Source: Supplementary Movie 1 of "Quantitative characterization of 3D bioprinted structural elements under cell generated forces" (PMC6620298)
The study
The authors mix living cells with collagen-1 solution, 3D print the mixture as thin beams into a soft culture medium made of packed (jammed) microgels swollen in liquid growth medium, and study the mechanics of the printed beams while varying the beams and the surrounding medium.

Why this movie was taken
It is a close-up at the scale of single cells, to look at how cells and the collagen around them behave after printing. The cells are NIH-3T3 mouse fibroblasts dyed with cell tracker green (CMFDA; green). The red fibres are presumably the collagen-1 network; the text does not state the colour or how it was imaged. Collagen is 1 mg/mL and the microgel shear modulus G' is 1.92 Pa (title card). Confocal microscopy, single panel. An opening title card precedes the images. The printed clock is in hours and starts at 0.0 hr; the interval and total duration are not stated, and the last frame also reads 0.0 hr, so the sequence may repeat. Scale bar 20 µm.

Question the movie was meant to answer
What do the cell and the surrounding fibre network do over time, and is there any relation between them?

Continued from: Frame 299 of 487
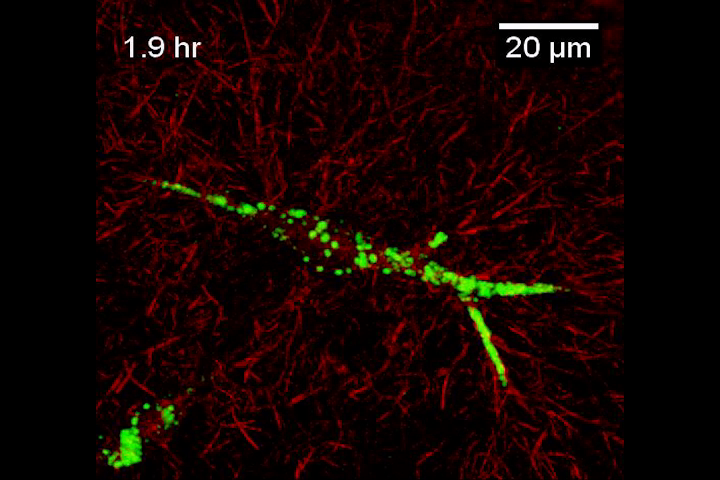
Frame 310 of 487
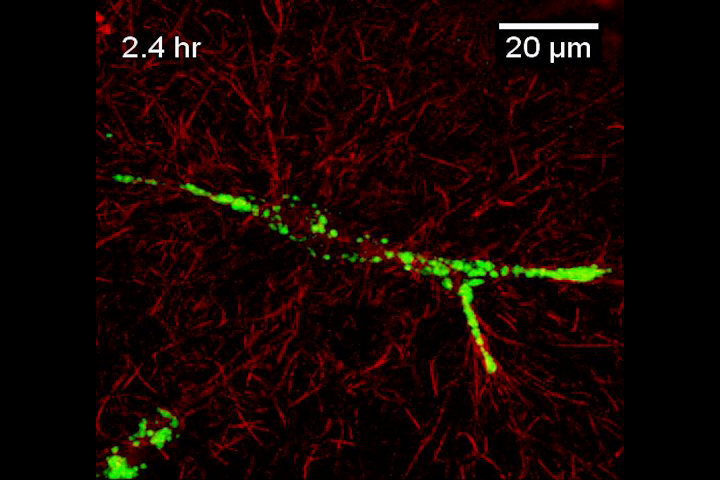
The fibroblast stretches to about 105 µm while its branched end and the gel around it move inward together. From 1.9 to 2.4 hr the fork, where the lower and middle arms meet, shifts roughly 3 µm toward the cell's upper side, and the collagen beyond it moves by a similar amount, up to about 3 µm along each axis. A crossed fibre near the second cell barely moves, so this is not uniform drift. The gel in this plane loses about 5% of its area, almost all after 2.0 hr: contraction restarts once the middle and opposite arms have extended, as if new anchorages had to be made before they could be loaded.

The lower arm shortens by 2.0 hr, lengthens by 2.2 hr and shortens again, ending near its starting length, so most of its tip's net displacement is the whole arm moving with its gel. Its collagen fan stays at the tip through these reversals, suggesting adhesions that hold or re-form as actomyosin pulls, although focus can change which strands appear.

The middle arm advances mostly by 2.0 hr, then fills distally behind a thin neck. The opposite arm also extends early and holds. Probably both ends protruded before tension slimmed the body.

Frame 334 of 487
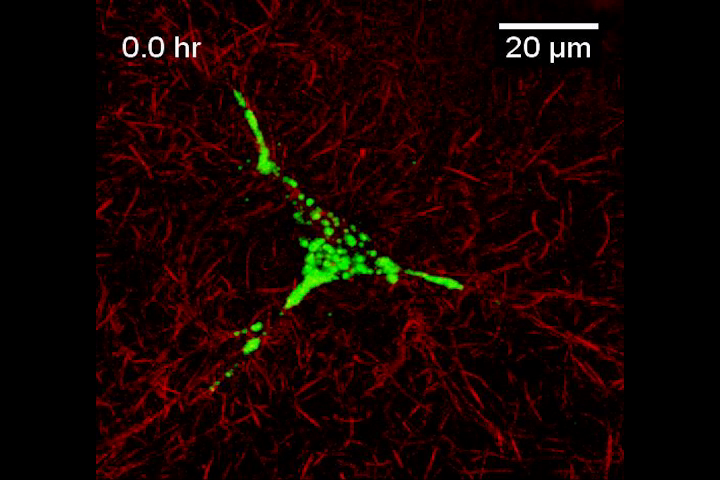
The fibroblast shortens its branched end mainly by contracting its lower arm. Between 2.4 and 2.6 hr this arm goes from about 20 to 14 µm while its junction at the fork moves only 1–2 µm, so this is shortening of the arm itself, unlike the whole-arm shift in the previous interval. CMFDA-filled cytoplasm packs more tightly at the fork as the middle tip blunts and draws back about 3 µm, consistent with actomyosin returning cytoplasm. The opposite arm keeps its reach, so its anchorage probably holds.

Fibres near the lower tip move about 1–2 µm cellward, whereas the tip itself retreats about 7 µm. It therefore mostly slid back along strands that already flanked the shaft, while still hauling them a little; gel contraction continues, with another 2–3% of area lost in this plane.

The second cell's front and rear lumps advance together about 8–9 µm toward the first, favouring migration over a focal change, though its body is only partly visible. The surrounding collagen moves less than 1 µm, so the gel did not carry it.

Restarting at 0.0 hr, the replay shows strands fanning out beyond the short arm before that arm extended there. Early alignment could thus have guided its growth, whatever created it.

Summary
Fibroblasts in collagen extend actin-driven protrusions, grip fibrils through integrins and pull with myosin II; this is known from other gels, as the movie labels none of these proteins. Here the fibroblast is already spread into three arms at 0.0 hr. By 0.5 hr it has withdrawn the beaded arm and become two-ended; the fibres along that arm slip away from the cell, as in elastic recoil. From 0.5 hr it reels collagen in while it branches into the fibre-rich side, and by 1.2 hr its opposite end has swapped one arm for another. Contraction is strong until 1.5 hr, nearly pauses until 2.0 hr while arms thin, refill and partly retract, then resumes to the end. The cell stretches from nearly 70 µm to about 105 µm by 2.4 hr, before its branched end shortens by 2.6 hr. Over the record the gel in this plane loses about a fifth of its area. A second cell appears by 1.4 hr. The sequence then replays, so it adds no independent evidence.

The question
Largely answered: the presumed collagen contracts, and its motion is organized around the cell. Tracked fibres draw together by about 6% of area between 0.5 and 0.7 hr (frame 195), 3% in each step from 1.2 to 1.5 hr (frames 207–214) and 2–3% per step after 2.0 hr (frames 225–248). The gel shortens by about a quarter along a diagonal near the cell's long axis and hardly across it, with the largest inward motion beyond the branched end; uniform drift would not do this. Arm tips sometimes ride in with their fibres (0.5–0.7 and 2.2–2.4 hr), sometimes stay while fibres pass inward (1.2–1.4 hr), and sometimes slide back along them (2.4–2.6 hr). In the study's beam movie with the same cells, in denser collagen, the whole beam shortens by roughly 14% in 17 hr.

Limits remain. This is one optical section with changing focus, there is no cell-free gel for comparison, and the second cell or cells outside the field may share the pull. Cause also runs both ways: strands already fan out beyond the short arm at 0.0 hr (frame 334), so fibres may guide protrusion. In other collagen gels, single cells make such guidance cues for themselves (PMC8956187).

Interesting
Gel contraction nearly stops from 1.5 to 2.0 hr while arms are rebuilt, and resumes once the middle and opposite arms have extended. The cell may need new adhesions before it can load the gel again. Confidence is moderate for the pause, low for the cause. Faster z-stacks with adhesion and actin markers, with and without blebbistatin, would test this.

Fibres keep the pattern of arms that have gone: the tract along the first beaded arm recoils yet stays aligned (0.5 hr, frame 192), and a fan marks the arm lost at the opposite end from 1.2 hr to the end. Part of the deformation may be permanent; in other collagen gels, bundles made by cell traction keep residual strain after cytochalasin D (PMC5635002). Confidence is low here, because alignment may predate the cell. Imaging from printing onward, then relaxing the cell with cytochalasin D, would separate these.

The second cell advances toward the first along strands lying between them (about 8–9 µm from 2.4 to 2.6 hr, partly regaining ground after a small retreat), while the gel there barely moves. Mechanical attraction through collagen is possible; chance or guidance by existing fibres is equally so. Confidence is moderate for migration, low for attraction. Tracking many pairs, cutting intervening strands by laser and inhibiting myosin in one partner would distinguish these.

